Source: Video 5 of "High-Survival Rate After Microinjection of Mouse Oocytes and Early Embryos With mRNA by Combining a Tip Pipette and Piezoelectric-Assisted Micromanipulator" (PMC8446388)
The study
The authors inject mRNA into the cytoplasm of mouse oocytes and embryos at several stages, using a fine-tipped glass needle with a piezoelectric device that gives it small mechanical pulses.

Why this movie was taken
It shows the procedure on one cell type. The caption says MII oocytes, from superovulated 8-week-old ICR mice, collected 13 h after hCG. Some cells seem to show round, nucleus-like spots, so a mix-up with the companion movie of fertilized eggs cannot be excluded. Each cell is surrounded by a zona pellucida. The wide blunt pipette on the right is the holding pipette; the thin one on the left is the injection needle. In the study the injected sample was mRNA encoding GFP. This is a single transmitted-light view on an inverted microscope, with no fluorescent marker shown. Scale bar 73.5 µm; frame interval and playback speed are not stated.

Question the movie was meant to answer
How do the zona pellucida and the cell respond to the needle during injection, and what do the cells look like afterwards?

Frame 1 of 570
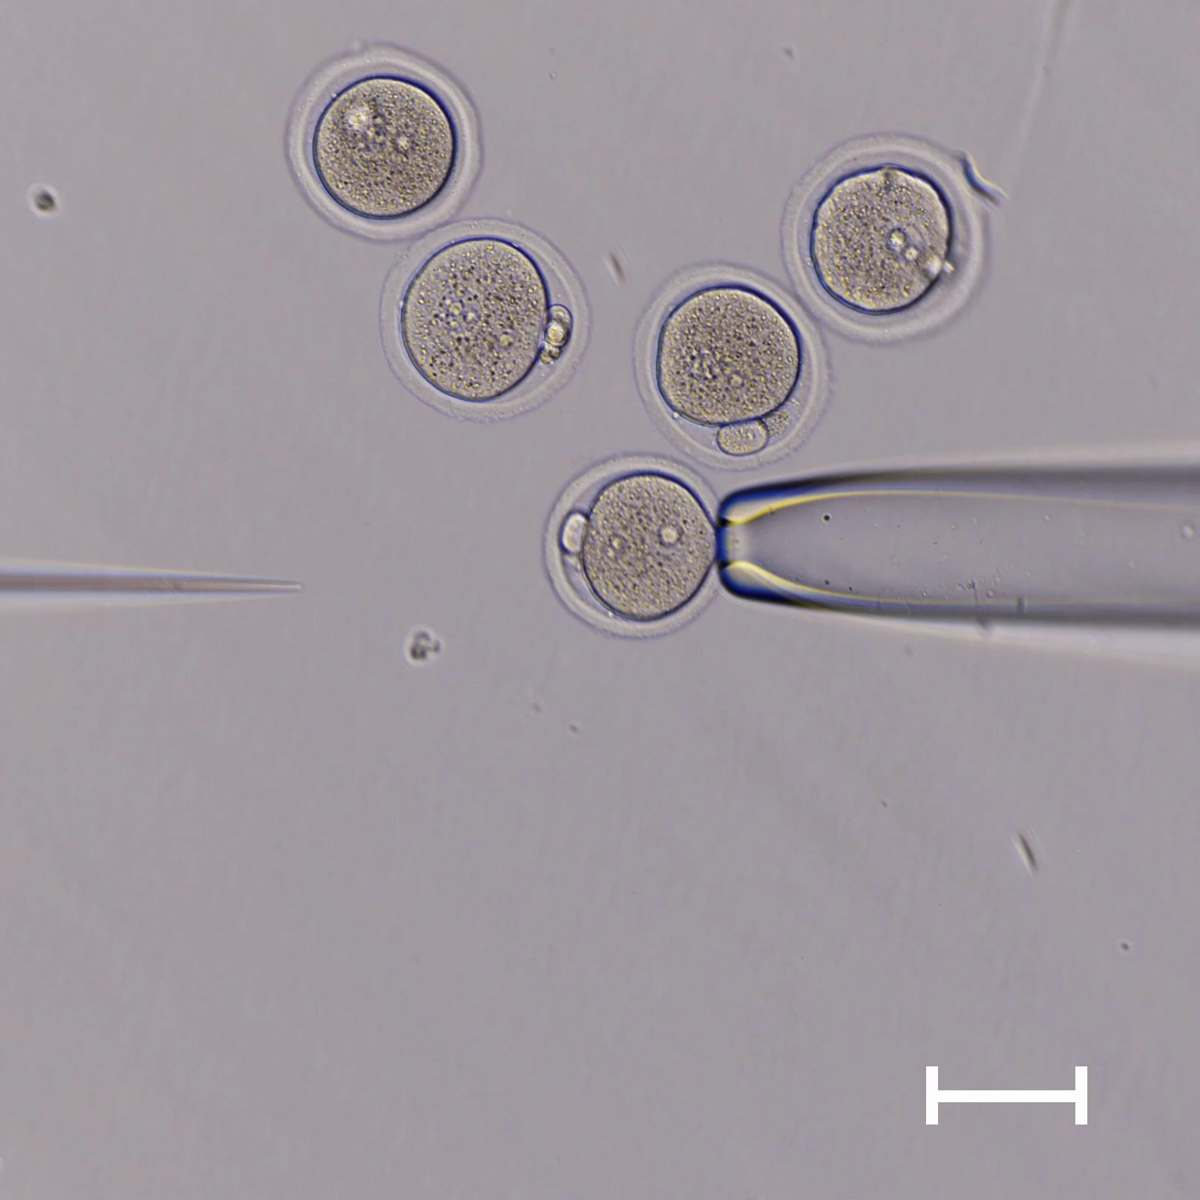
These are mouse egg-stage cells before injection, each a large granular cell about 65 µm across inside a zona pellucida, the elastic glycoprotein coat. A fluid-filled perivitelline space separates the coat from the plasma membrane, which is backed by an actin-rich cortex. From other work, an MII oocyte waits for sperm with its chromosomes on a spindle and no nuclear envelope, and runs on stored maternal mRNA and ribosomes, so injected GFP mRNA can be translated without transcription. The experiment tests two barriers that probably fail differently: the zona can be bored through, whereas the compliant membrane tends to stretch around a tip until a piezo pulse breaks it, then must reseal.

No injection is under way: the needle tip sits about 115 µm short of the held cell, whose zona rests against the holding pipette with little distortion. A small cell in its perivitelline space, on the needle side, is a polar body, evidence that meiosis has progressed. The held cell also contains two round, clear spots resembling pronuclei or their nucleoli, and a neighbour has a smooth body beside a more granular one, possibly second and first polar bodies. Both features fit fertilized eggs better than MII oocytes, though vacuoles and a fragmented first polar body remain possible.

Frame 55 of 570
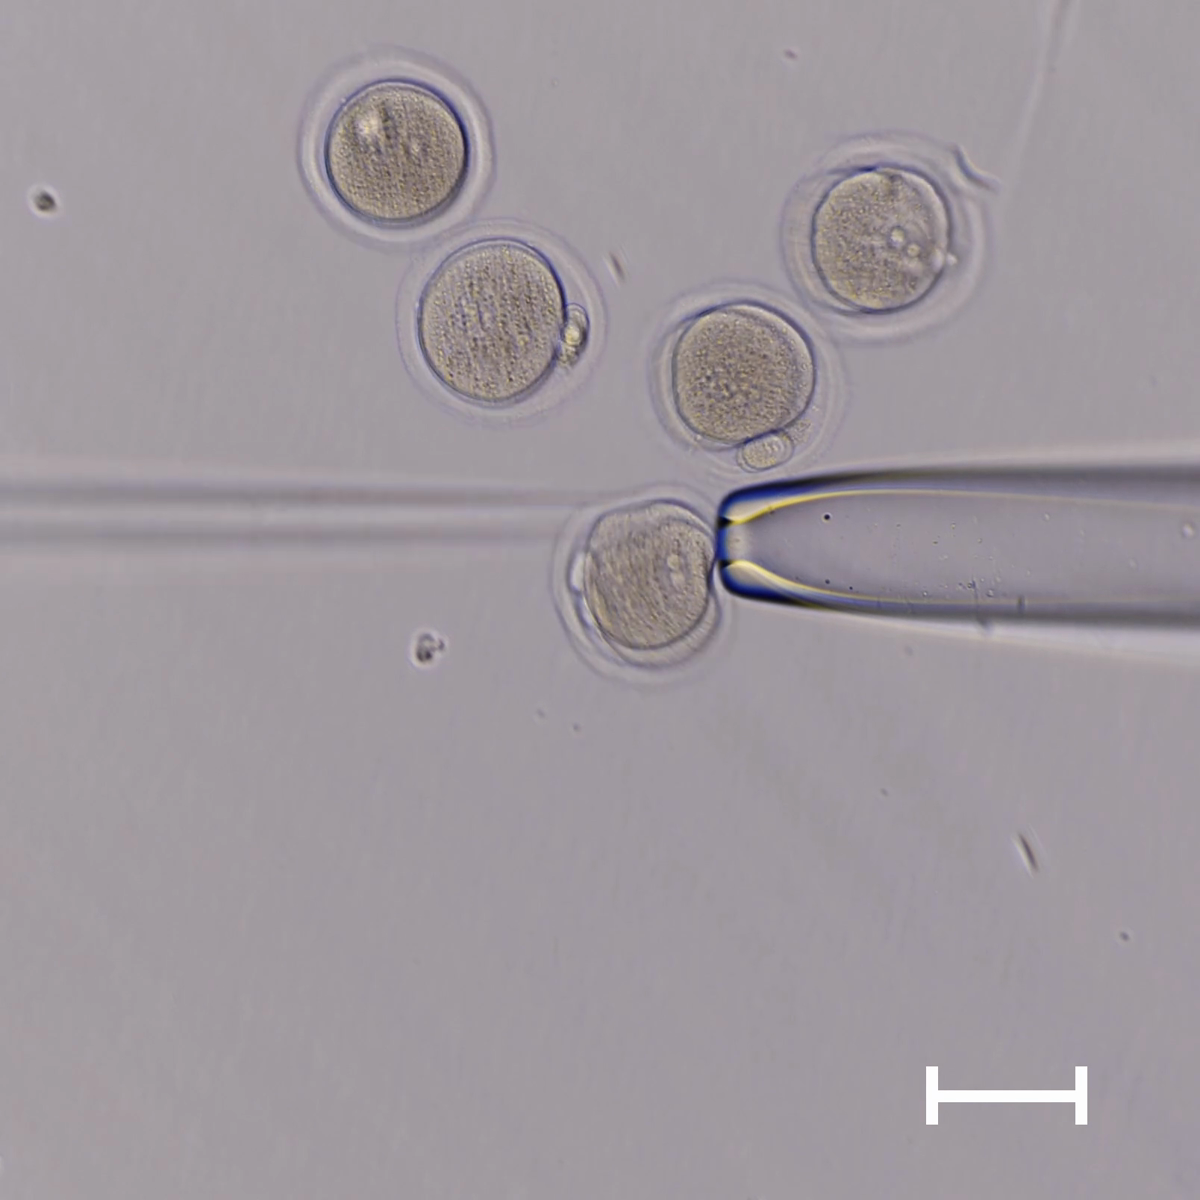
The first egg takes the needle's push together with its zona, and its cytoplasm then changes in front of the needle as if fluid had been delivered. The tip first works at the coat beside the polar body with only a shallow dimple, consistent with piezo pulses boring the zona. It then advances and folds zona and egg surface into a sharp notch, which holds almost unchanged while the needle stays.

During that hold, around frame 44, a compact darker patch about 9 µm wide appears from one frame to the next, roughly 15 µm beyond the notched membrane and in line with the needle, while the rest of the cytoplasm hardly changes. A membrane that had merely stretched further should not do this, so a membrane break followed by a small injected volume is the likely cause, although neither the hole nor the tip inside the cytoplasm can be seen.

When the needle pulls back, around frame 50, the egg rounds up within a frame or two, its polar body and clear spot retained and no granules escaping. The streaked granules now come from overlapping images as the needle starts to push the egg off the holding pipette, not from piezo vibration or streaming.

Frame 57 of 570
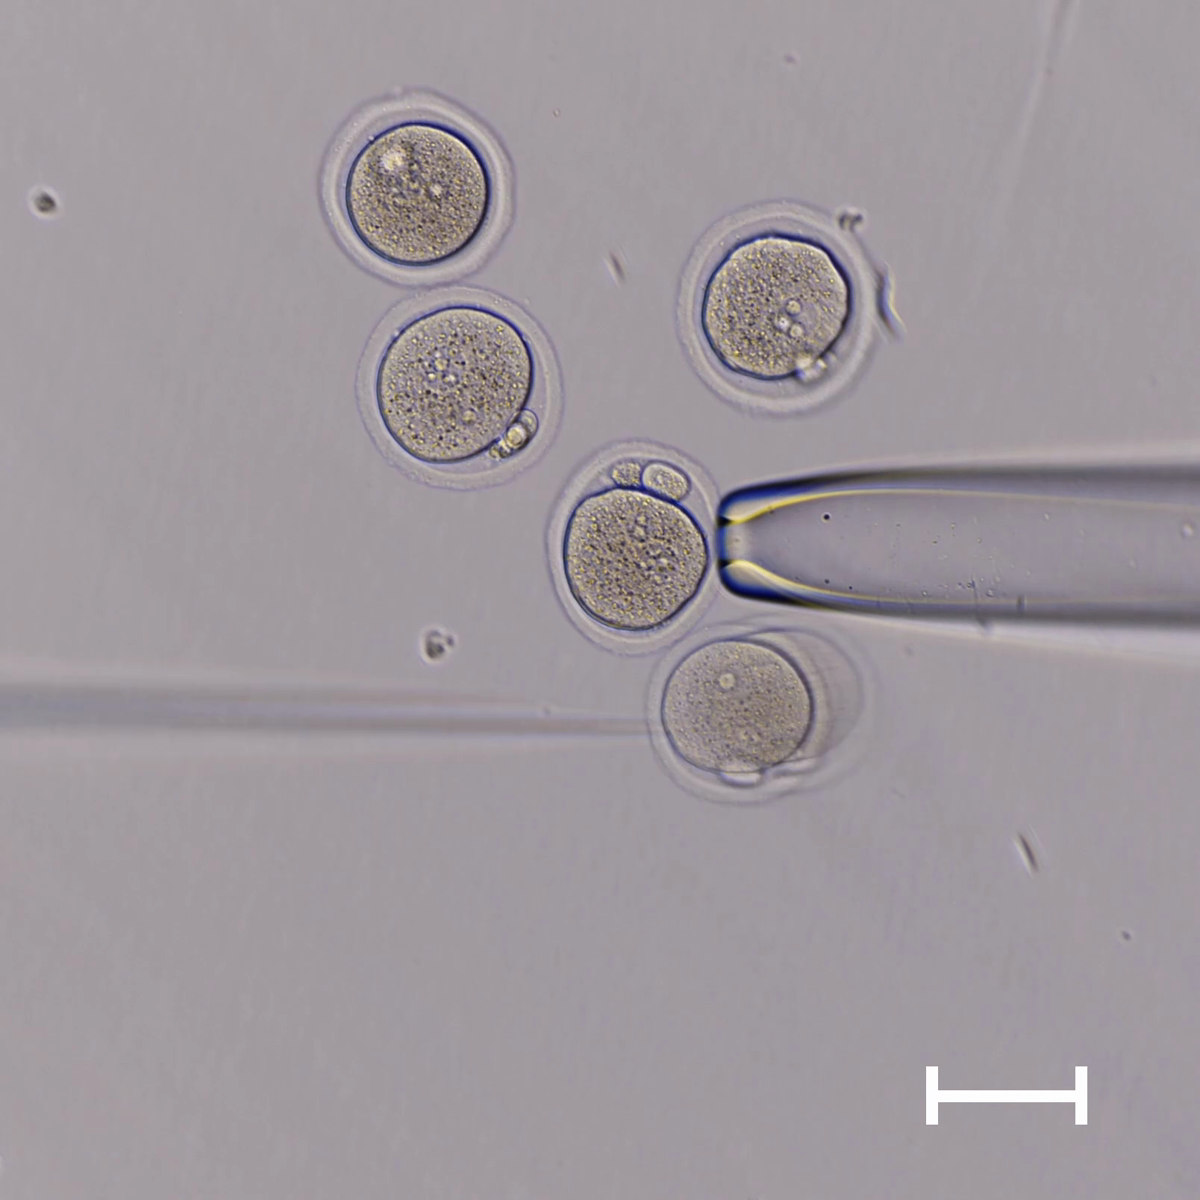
The first egg has been released and a second brought to the holding pipette, so this interval shows handling rather than penetration. The released egg lies about 75 µm away beside the needle, which probably pushed it aside. It is round, with its polar body and a clear spot still visible and no sign of lysis. This fits a membrane that was broken only locally and resealed, though whether mRNA went in cannot be told from transmitted light.

The neighbour with the smooth and granular bodies has taken its place after rolling roughly half a turn. Those bodies turned with it, as expected of polar bodies enclosed in the perivitelline space. Both are now distinct and several round clear structures lie centrally, strengthening suspicion of a fertilized egg without excluding a fragmented first polar body.

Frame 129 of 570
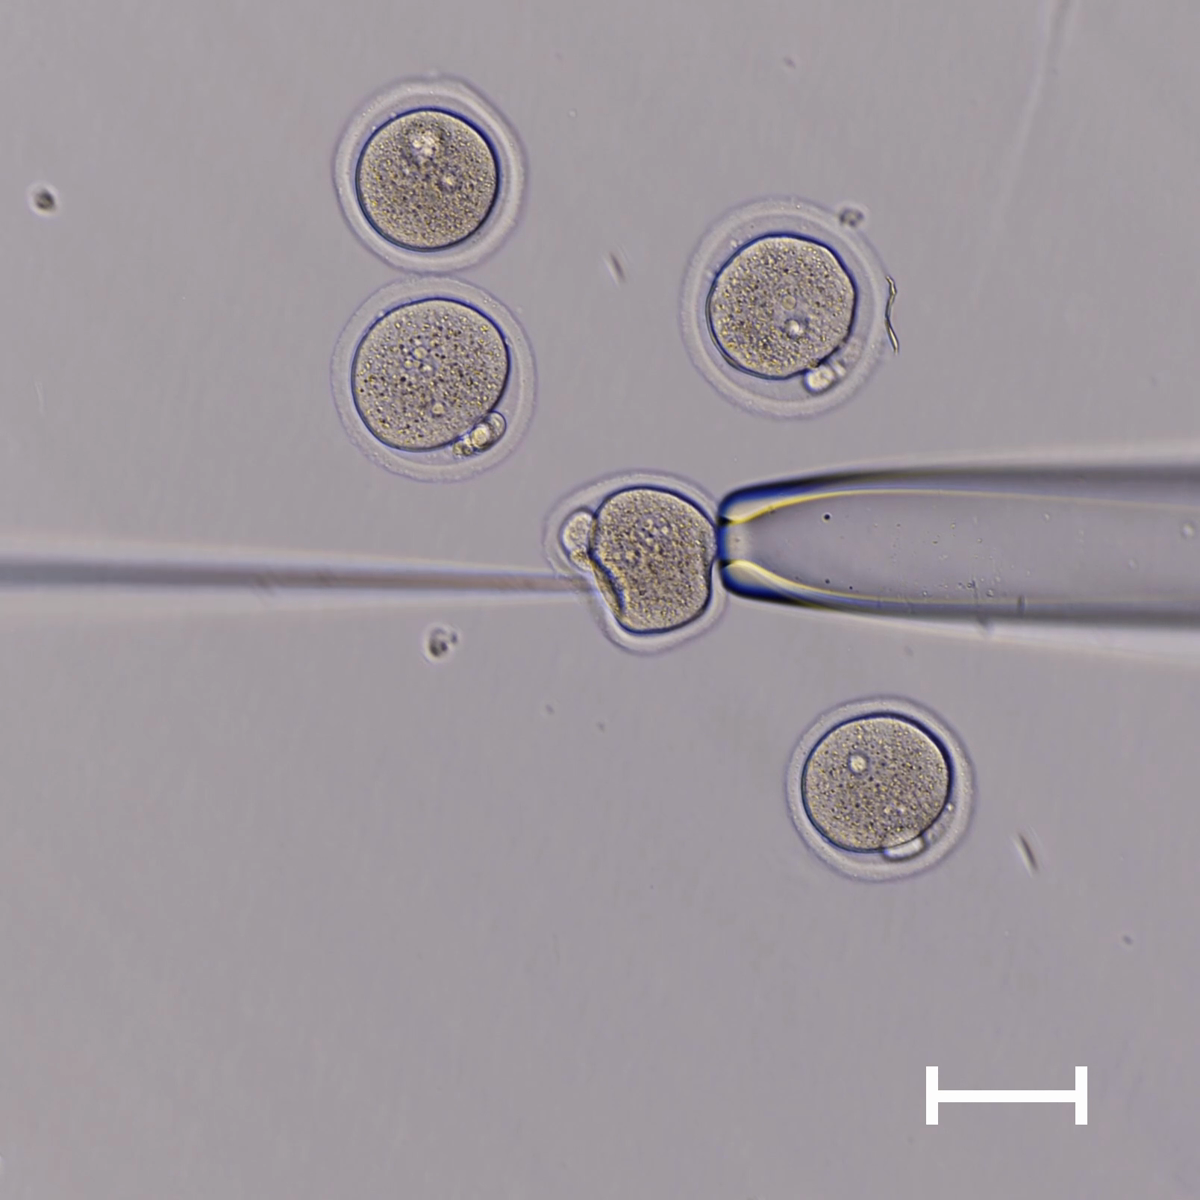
The second egg and its zona are yielding together to repeated pushes of the needle. The egg first rolled roughly a quarter turn, bringing both polar bodies to the needle side, so the needle meets the zona beside them, where the perivitelline space is wide. In bovine oocytes, drilling the zona at its widest gap spares the membrane (PMC12401136). The tip rests there with almost no change in shape, as expected if piezo pulses are boring the coat. It then advances three times: the surface becomes concave, partly recoils, dents and recoils again, and now dents a third time and stays concave, narrowed from about 67 to 40 µm along the needle's path.

The dent is far wider than the tip and the zona's outer contour folds inward too, which suggests that the coat still spreads load, so boring is probably incomplete, or the hole grips the shaft. The recoils between pushes show that the earlier dents were elastic. The nearly incompressible cytoplasm must shift sideways or out of the focal plane. Granules remain contained, with no visible leakage or sign of delivery yet.

The released egg is round and sharply bounded, with its clear spot and polar body retained, so it tolerated handling.

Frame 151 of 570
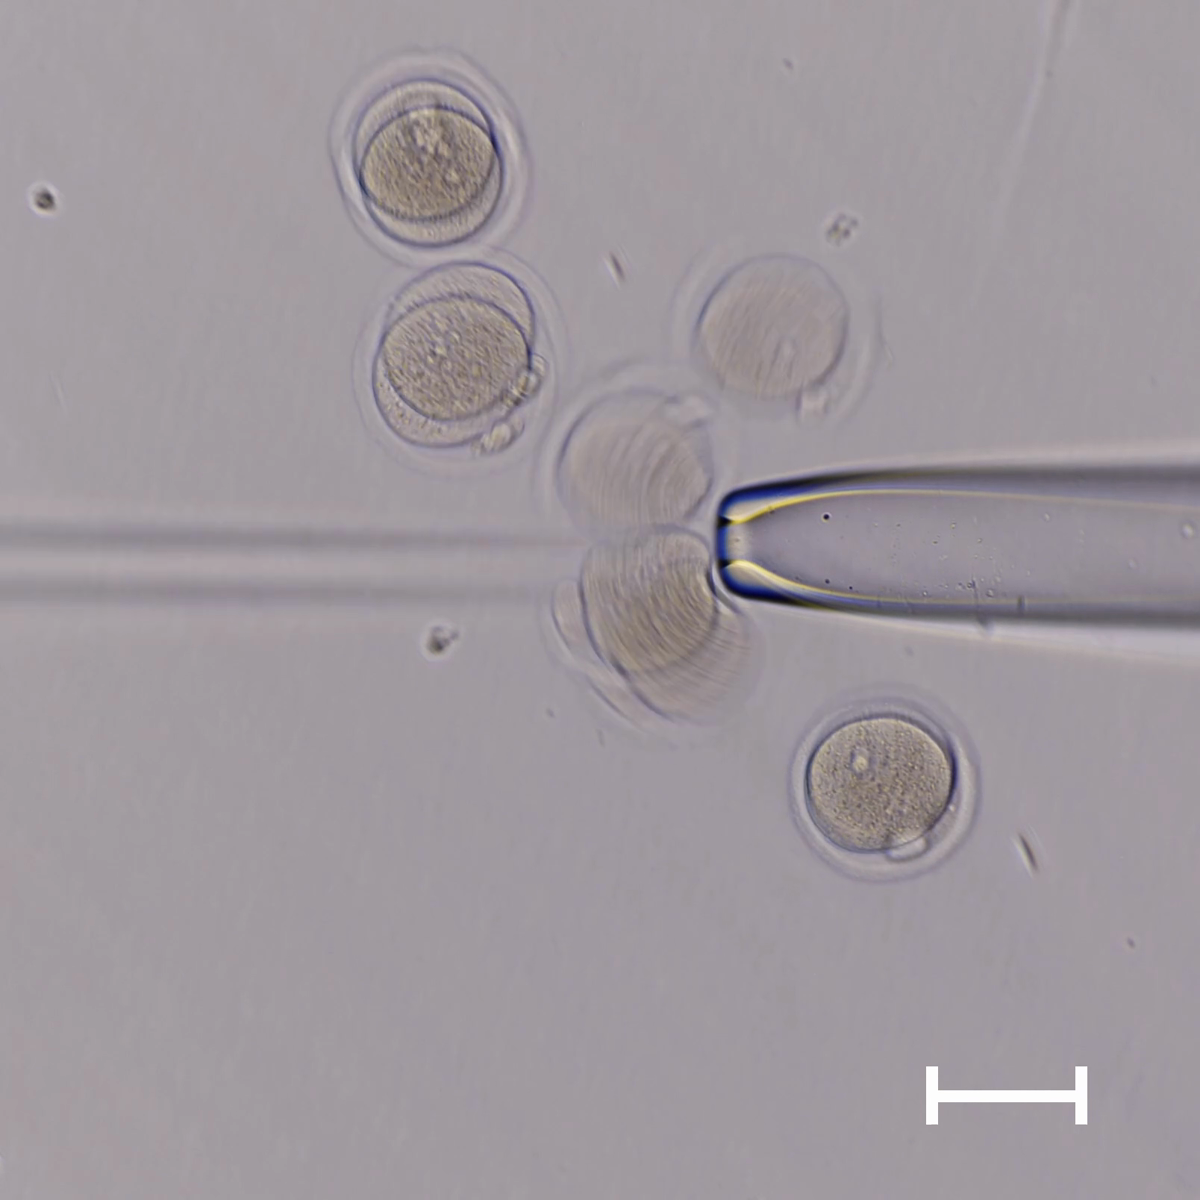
The second egg probably receives fluid and then springs back to a sphere. The dent was steady under the held needle until about frame 138, when a darker patch about 8 µm wide appeared abruptly, roughly 20 µm beyond the dented membrane and in line with the needle. Cytoplasm elsewhere hardly changed, which fits a piezo pulse breaking the stretched membrane and a small volume entering; the broken edge itself is not visible.

The egg then recoiled within a few frames as the needle withdrew, its stored energy in the zona, membrane tension and the actin cortex released as the load came off. The darkened cytoplasm stays inside for a short time after recoil, so it was not merely a fold in the surface. Withdrawal leaves an egg about 70 µm across, with granules contained and both polar bodies under a continuous zona. The absence of visible leakage or immediate lysis suggests quick resealing. That the fluid carried mRNA is not shown.

The egg is now being released and a neighbour apparently brought toward the holding pipette; doubled outlines and curved granule streaks come from overlapping images of moving eggs, not cytoplasmic streaming.

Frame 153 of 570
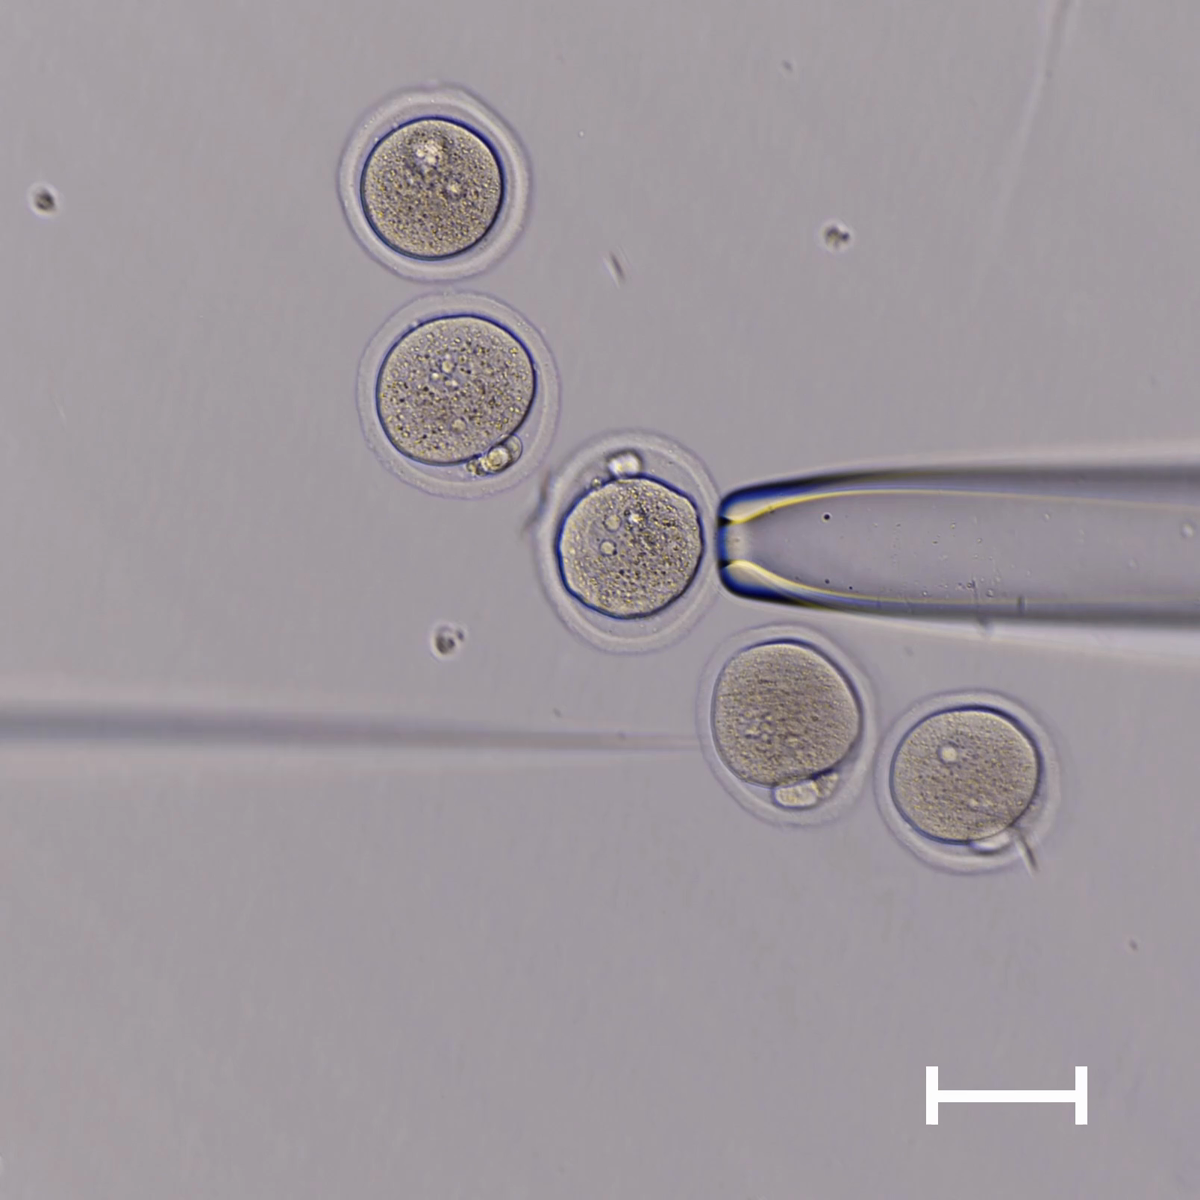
The second egg has been moved aside intact, and a third, not yet needled, now rests at the holding pipette. The needle tip lies beside the second egg's zona and probably pushed it clear. That egg turned on the way, its polar bodies now facing away from the needle, and the first egg shifted about 40 µm, probably nudged by it. Both stay round with granules contained and zonae continuous, so the second egg's recovery persists through handling; mRNA delivery remains unproven.

The third egg differs before any visible needle contact: its surface is gently scalloped inside a clear perivitelline space. The actin cortex may be contracting unevenly, or slight water loss may have left the membrane slack, so this waviness should not later be read as injection damage. Its clear round bodies, about 6 µm wide, are small for whole pronuclei but fit nucleolus-like bodies within them; small vacuoles remain possible. With a polar body present, this adds to the suspicion of fertilized eggs.

